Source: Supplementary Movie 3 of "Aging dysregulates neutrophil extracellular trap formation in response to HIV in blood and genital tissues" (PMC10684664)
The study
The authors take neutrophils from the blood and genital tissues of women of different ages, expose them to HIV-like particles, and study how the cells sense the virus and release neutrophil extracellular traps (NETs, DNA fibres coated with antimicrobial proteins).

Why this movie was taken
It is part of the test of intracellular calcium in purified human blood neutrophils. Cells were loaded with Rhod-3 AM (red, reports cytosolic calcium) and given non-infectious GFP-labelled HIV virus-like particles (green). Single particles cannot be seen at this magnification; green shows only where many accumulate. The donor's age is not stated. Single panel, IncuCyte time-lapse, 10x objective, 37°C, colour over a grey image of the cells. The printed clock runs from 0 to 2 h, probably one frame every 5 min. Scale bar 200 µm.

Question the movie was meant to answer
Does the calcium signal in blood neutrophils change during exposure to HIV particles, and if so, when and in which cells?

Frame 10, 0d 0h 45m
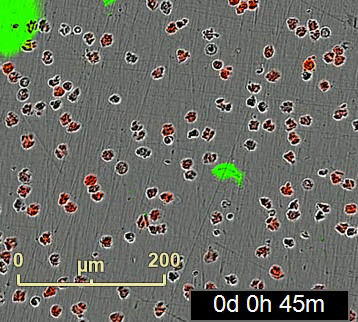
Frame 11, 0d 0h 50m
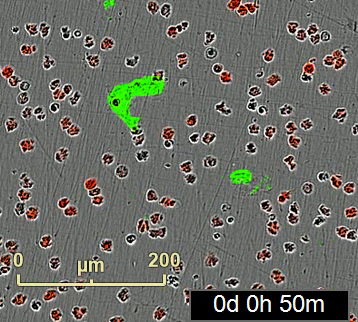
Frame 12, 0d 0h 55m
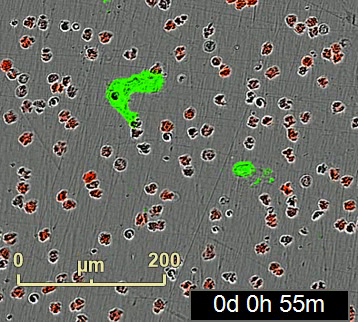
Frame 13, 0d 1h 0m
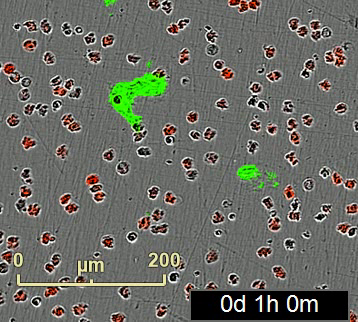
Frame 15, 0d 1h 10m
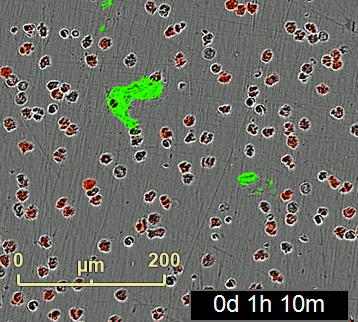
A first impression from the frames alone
The GFP mass appears pinned on neutrophils that were already there. Seen: at 45 min, before the mass arrives, neutrophils already sit where its upper end, its bend (the covered cell) and its lower end will lie. From 50 min the material runs between these cells, bends at one and keeps its place relative to them for 70 min. The smaller mass is not visibly held by cells at its ends and sheds fragments. Inference: adherent neutrophils may act as sticky posts that catch and stretch a deformable particle-rich sheet or strand, rather than engulfing or swarming it. The material could contain DNA or NET remnants, mucus-like protein or only aggregated particles. The absence of visible NETs therefore does not exclude DNA inside the mass. Three coincidences noticed after the fact, at this cell density, could still be chance.

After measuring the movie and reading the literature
Drifting HIV clump settles on cells, apparently by chance
A large HIV-particle clump drifts in, settles across neutrophils that were already there and stays put, but over eight such masses in four movies the number of cells touched averaged what random placement gives, so this movie is not good evidence that the cells act as posts that catch it.

What is untested comes first. No particle-only well, DNase, adhesion block or DNA dye exists for this movie, so neither the mass's composition nor what holds it can be shown.

What is seen. At 45 min a large GFP-bright patch lies blurred in the upper-left corner. Five minutes later a bent, in-focus mass lies across neutrophils that were already there: one at a corner of its upper end, one at the bend, a pair at its lower tip. After correction for jitter its centroid moves less than about 3 px over 70 min while its area falls 21% from peak. The reader's description holds for this one mass.

Do cells catch it? The coincidence is strong only when landmarks are chosen to be where the cells are (P 0.003-0.007). From the mass's own shape, six tests give P 0.026-0.25; contact within end and bend regions gives 0.04-0.14. Rim retreat is smaller beside cells from two of three starting frames, but not reliably. These lean weakly toward the reader.

More events pull the other way. Across eight masses in Movies 1, 2, 3 and 5, contact with cells averaged the 50th percentile of random placement and covered cells the 51st. This mass touches 3 cells where about 4 are expected, although it covers 3 where 1.7 are expected. One of the two masses scored as touching none looks close to cells in the image, so the rule may undercount. Eight events exclude a strong general effect better than a weak one. Movie 5 is mixed: one corner shortens back to a cell, another stays without one, and the corner test gives P 0.115. I therefore keep about 18% for sticky posts and 75% for chance settling.

What the mass may be. The source describes VLP signal becoming visible when particles accumulate in NETs and shows such masses with DNA and histone H3. All six masses tested in Movies 1 and 2 carry red DNA signal, but green-dominated objects occur too. A detached HIV-NET complex is likely here, about 65%, by inference. Adhesion of cells to suspended NETs is published, so stickiness would not be a new mechanism.

Side point. In 4 of 4 arrivals inspected in Movies 1 and 2, a blurred disc precedes the in-focus, DNA-positive clump. These masses entered ready-made, so appearance in the field need not mark local release. How many of the paper's counted NETs do this is unknown.

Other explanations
1. Neutrophils as sticky posts that catch or stretch the mass (first reader). About 18%. For: three sites at two ends and bend in 1 of 1 mass; edges steady while area falls 21%; larger mass steadier than the smaller; rim retreat lower beside cells from frames 12 and 14 (differences 0.64 px, P 0.135, and 0.60 px, P 0.12); Movie 5 corners lie nearer cells than random (7.4 vs 10.2 px, P 0.115), and one corner shortens back to a cell. Against: contact at chance over 8 masses; rim difference vanishes from frame 13 (-0.09 px, P 0.53); in Movie 5 the rim retreats more near cells (3.1 vs 0.6 px), though green lost over cells confounds this; one Movie 5 corner stays put without a touching cell. None of these tests blocks adhesion.
2. NET released on the spot by the touched cells. About 5%: the mass is absent one frame before, a large patch is elsewhere, and the cells are still recognisable afterwards.
3. Display artefact. About 2% for the mass and its position. The shrinkage is partly signal loss (core green-minus-red 173 to about 156).
A separate question is composition: DNA-containing HIV-NET complex (about 65%) or VLP/protein aggregate without DNA (about 35%). This movie cannot separate them.

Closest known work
PMC10684664 (source, opened): nearest for the object, HIV-NET masses with DNA, H3 and VLPs; no claim on landing or anchoring found.
PMC5293257 (passages opened): nearest for the mechanism. Suspended, cell-free NET material supports DNA- and integrin-dependent adhesion of K562 cells through fibronectin, and the authors suggest the same for neutrophils. Differs: purified NETs as substrate, no virus, no shaping of an arriving mass.
PMC5626807 (passages opened): coated particles accumulate on NET fibres; no cell posts.
PMC8053999 (passages opened): macrophages fold fungal hyphae; active bending of partly engulfed targets.
PMC4389265 (search abstract only): NETs anchored to vessel wall by von Willebrand factor. PMC5021349 (search abstract only): neutrophils adhere to and migrate on Candida biofilm.
Left as new: only a description of one particle mass coming to rest on neutrophils; no new mechanism is shown.

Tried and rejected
Eye-picked landmarks against random placement (P 0.003-0.007): circular, because cells defined the landmarks. Shape-defined landmarks: summed distance P 0.17, 0.083, 0.21; largest distance P 0.16, 0.026, 0.25: not robust. Best contact in end and bend regions: P 0.04-0.14, favouring contact but not decisive and with post-hoc regions. Covered cells: 2 against 2.8 in a check but 3 against 1.69 in a check, under different masks and radii, so sensitive to definition. Rim retreat: inconclusive. Movie 5 corners: P 0.115, suggestive only. Eight-mass contact test: at chance; it registers contacts where visible (3 here, 7 in Movie 5) but may undercount in one case, and power for a weak effect is low. Movies 4 and 6 were not put through it: Movie 4 masses faint, Movie 6 cells barely visible.

